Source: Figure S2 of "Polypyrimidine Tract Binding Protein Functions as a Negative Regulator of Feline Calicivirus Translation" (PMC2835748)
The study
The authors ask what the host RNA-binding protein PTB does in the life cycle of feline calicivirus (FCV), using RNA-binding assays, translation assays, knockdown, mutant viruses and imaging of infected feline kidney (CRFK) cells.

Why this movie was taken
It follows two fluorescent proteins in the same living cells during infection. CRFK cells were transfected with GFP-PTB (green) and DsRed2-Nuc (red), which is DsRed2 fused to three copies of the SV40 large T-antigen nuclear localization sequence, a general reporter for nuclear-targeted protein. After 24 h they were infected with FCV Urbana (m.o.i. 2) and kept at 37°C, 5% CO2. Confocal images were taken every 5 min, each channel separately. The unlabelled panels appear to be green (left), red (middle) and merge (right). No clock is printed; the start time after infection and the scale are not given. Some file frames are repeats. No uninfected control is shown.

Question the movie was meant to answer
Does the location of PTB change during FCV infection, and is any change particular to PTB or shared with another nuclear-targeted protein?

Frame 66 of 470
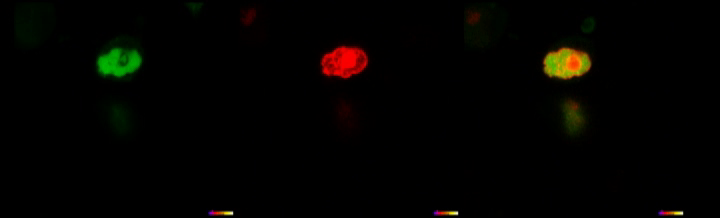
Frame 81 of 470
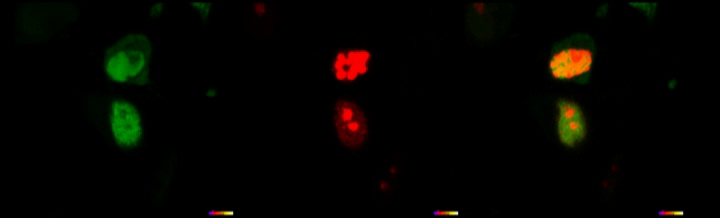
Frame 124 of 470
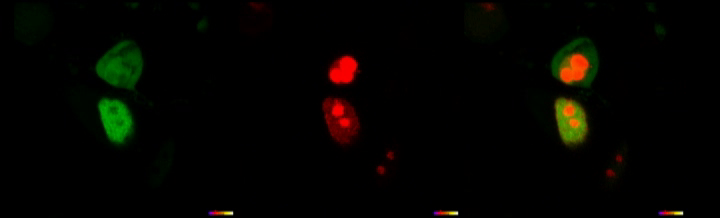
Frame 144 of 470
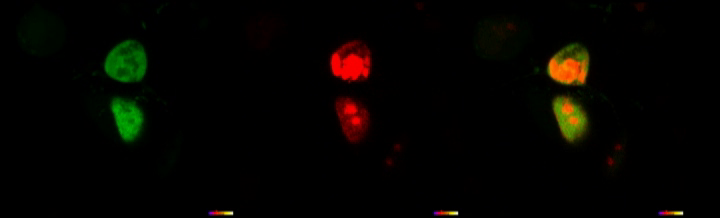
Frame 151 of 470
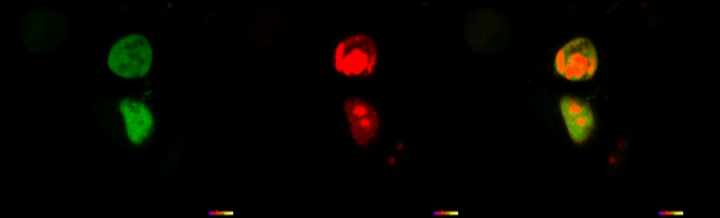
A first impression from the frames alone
Nuclear containment fails in two steps, with PTB leaving hours before DsRed2-Nuc in both cells. Seen: in the upper cell cytoplasmic GFP-PTB builds up from about 66-81, while DsRed2-Nuc stays confined until about 136. In the lower cell PTB enters the cytoplasm near 221-224 and DsRed2-Nuc escapes only near 309. In each case PTB exit coincides with nuclear shrinkage and buckling, and PTB approaches an even distribution rather than emptying the nucleus. Established: DsRed2 is tetrameric and the SV40 signals bind importins; apoptosis can alter pores before the envelope breaks. Inference: there are two separate barrier events, first lost retention or a wider pore limit, then envelope rupture. A virus-directed PTB relocation and a size or binding filter in dying cells would look the same here.

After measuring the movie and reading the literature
Infected nuclei leak PTB before a red marker
In 2 of 2 bright infected cells in one movie the RNA-binding protein PTB spreads into the cytoplasm two to three hours before a red nuclear marker gets out; the authors already reported this order, and although the spill comes with nuclear collapse, whether dying or the virus causes it is untested.

What cannot be settled comes first. There is no mock-infected movie, no death control, no caspase block, no inert reporter matched in size to GFP-PTB, and no blot of the fusion protein. The cause of the leak is therefore untested, and the counts are small: 2 cells for the order of events, 3 cells in two movies for the link to nuclear collapse.

The order itself is real in 2 of 2 bright cells. In the upper cell green rises in the cytoplasm from frame 69 while red stays in until 136; in the lower cell green crosses at 221 and red at 309. At about 2 min per frame the gaps are 2.2 and 2.9 h. Focus changes dim both colours together and cannot separate them.

Two parts of the first reader's account need trimming. First, collapse and spill go together in the lower cell and in S1, but in the upper cell buckling comes first and shrinkage follows. Distorted nuclei also sat for long periods without a large leak. Second, PTB does not simply even out. Measured against the clear part of the lower nucleus, cytoplasmic green reaches only 0.60-0.85 by frame 301, and in S1 no more than about 0.4 in usable frames.

My preferred reading, at about even odds, is that the large spill is chiefly loss of nuclear retention in a dying cell, and that red escapes when a further barrier or its binding gives way. Red escape is abrupt in both cells. In the upper cell it happens without loss of total green, so it is not lysis; in the lower cell it accompanies a bleb and falling green. During the gap most red is condensed, and dimmer red beside the bright bodies is also kept in (80-119 against about 2 or less in cytoplasm, both cells). That fits a size limit or continued import, but bound protein and glow from saturated bodies are not excluded.

Evidence for a virus-directed shift remains: a small rise in cytoplasmic green before collapse, and endogenous PTB moving in fixed infected cells with smooth nuclei, some near replication complexes. Both processes may occur.

The paper reports the order with a 1.5 h gap and suggests pore modification or apoptosis for the general effect. PTB also moves in virus-free apoptosis, staged leakage in apoptosis is reviewed, and enteroviruses release an inert 90 kDa nuclear reporter. What remains new is modest: a second cell, longer onset gaps, and the collapse that accompanies the spill. DsRed2-Nuc is a weak control for PTB specificity.

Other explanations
(1) Virus-directed, PTB-specific relocation, the authors' reading, about 0.3. For: Fig. 5B-C correlation of NS6-7 with cytoplasmic PTB, smooth nuclei, the small rise before collapse and incomplete equalisation, Fig. 7 cytoplasmic PTB near replication complexes and bound to viral RNA. Against: the largest change comes at nuclear collapse in 3 of 3 cells over two movies; DsRed2-Nuc, a tetramer with three strong signals (established knowledge), is not a matched comparator and becomes condensed. Decisive test (caspases blocked, or mock death) not available.

(2) One opening only, with red held back solely by binding to condensed material, about 0.15. For: bright red bodies, dome dissolving 306-314, sloped dim red profile. Against, not decisive: dim red outside the bodies also stays inside.

(3) Size filter (GFP-PTB about 85 kDa, red tetramer about 115-120 kDa; estimates): compatible, untested, cannot be separated from continued import; a sub-case of the best explanation.

(4) Cleavage of GFP-PTB to a smaller green fragment: untested; no blot shown for these cells.

(5) Focus, bleed-through or panel timing: below 0.03; same-frame divergence lasts 67 and 88 frames in two cells at different times.

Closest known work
NEAREST: PMC2835748 (source, opened): same movie, same order. Left as new: the second cell, onset gaps of 2.2 and 2.9 h, and the association of the large spill with nuclear collapse (2 cells here, 1 in S1).

PMC3857619 (opened): TRAIL apoptosis alone moves PTB from nucleus to cytoplasm within hours. Same protein and direction; no virus, no two-colour order.

PMC7184752 (review, opened): nuclear envelope permeability rises during apoptosis, by caspase-dependent and independent routes, with nuclear protein redistribution before late events. Same kind of staged leakage; no calicivirus.

PMC8310216 (review, opened): enteroviruses mislocalise a 90 kDa NLS-3xEGFP reporter, shown intact (Belov 2000). Same: infection leaks an inert NLS protein of PTB-like size; differs: picornavirus.

PMC3737158 (opened): rhinovirus nucleoporin cleavage and selective mislocalisation, fixed cells. PMC4278868 (opened): JEV moves PTB to cytoplasm. PMC6893618 (opened): cites mitochondrial apoptosis with caspase-9 and -3 in FCV infection.

PMC514989 (Belov 2004, not openable): title only, untested lead.

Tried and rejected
Near-equal PTB as evidence of a passive leak: withdrawn as stated, because a crescent-based nuclear mask gives 0.60-0.85 instead of 1.0-1.2 and S1 does not equalise. Collapse as a strict trigger: weakened by distorted nuclei that did not leak. Upper-cell ring ratio for red after 136 fails because the mask absorbs cytoplasm; area, total and images used. S1 inward movement of LC-DsRed: nuclear/cytoplasmic red 1.8 -> 3.7 at collapse, but LC-DsRed was not excluded before and green saturation leaves bleed-through and compaction open. S1 nuclear masks after about 271 are unreliable (threshold grows to include cytoplasm). Green-red correlation in the upper nucleus stayed positive (0.11-0.67), which does not support simple exclusion of PTB from red bodies in that cell. Faint left cell: clipped and overlapped. Faint lower-right cell: red nucleolar spots persist with focus-driven swings, green too weak, infection state unknown.

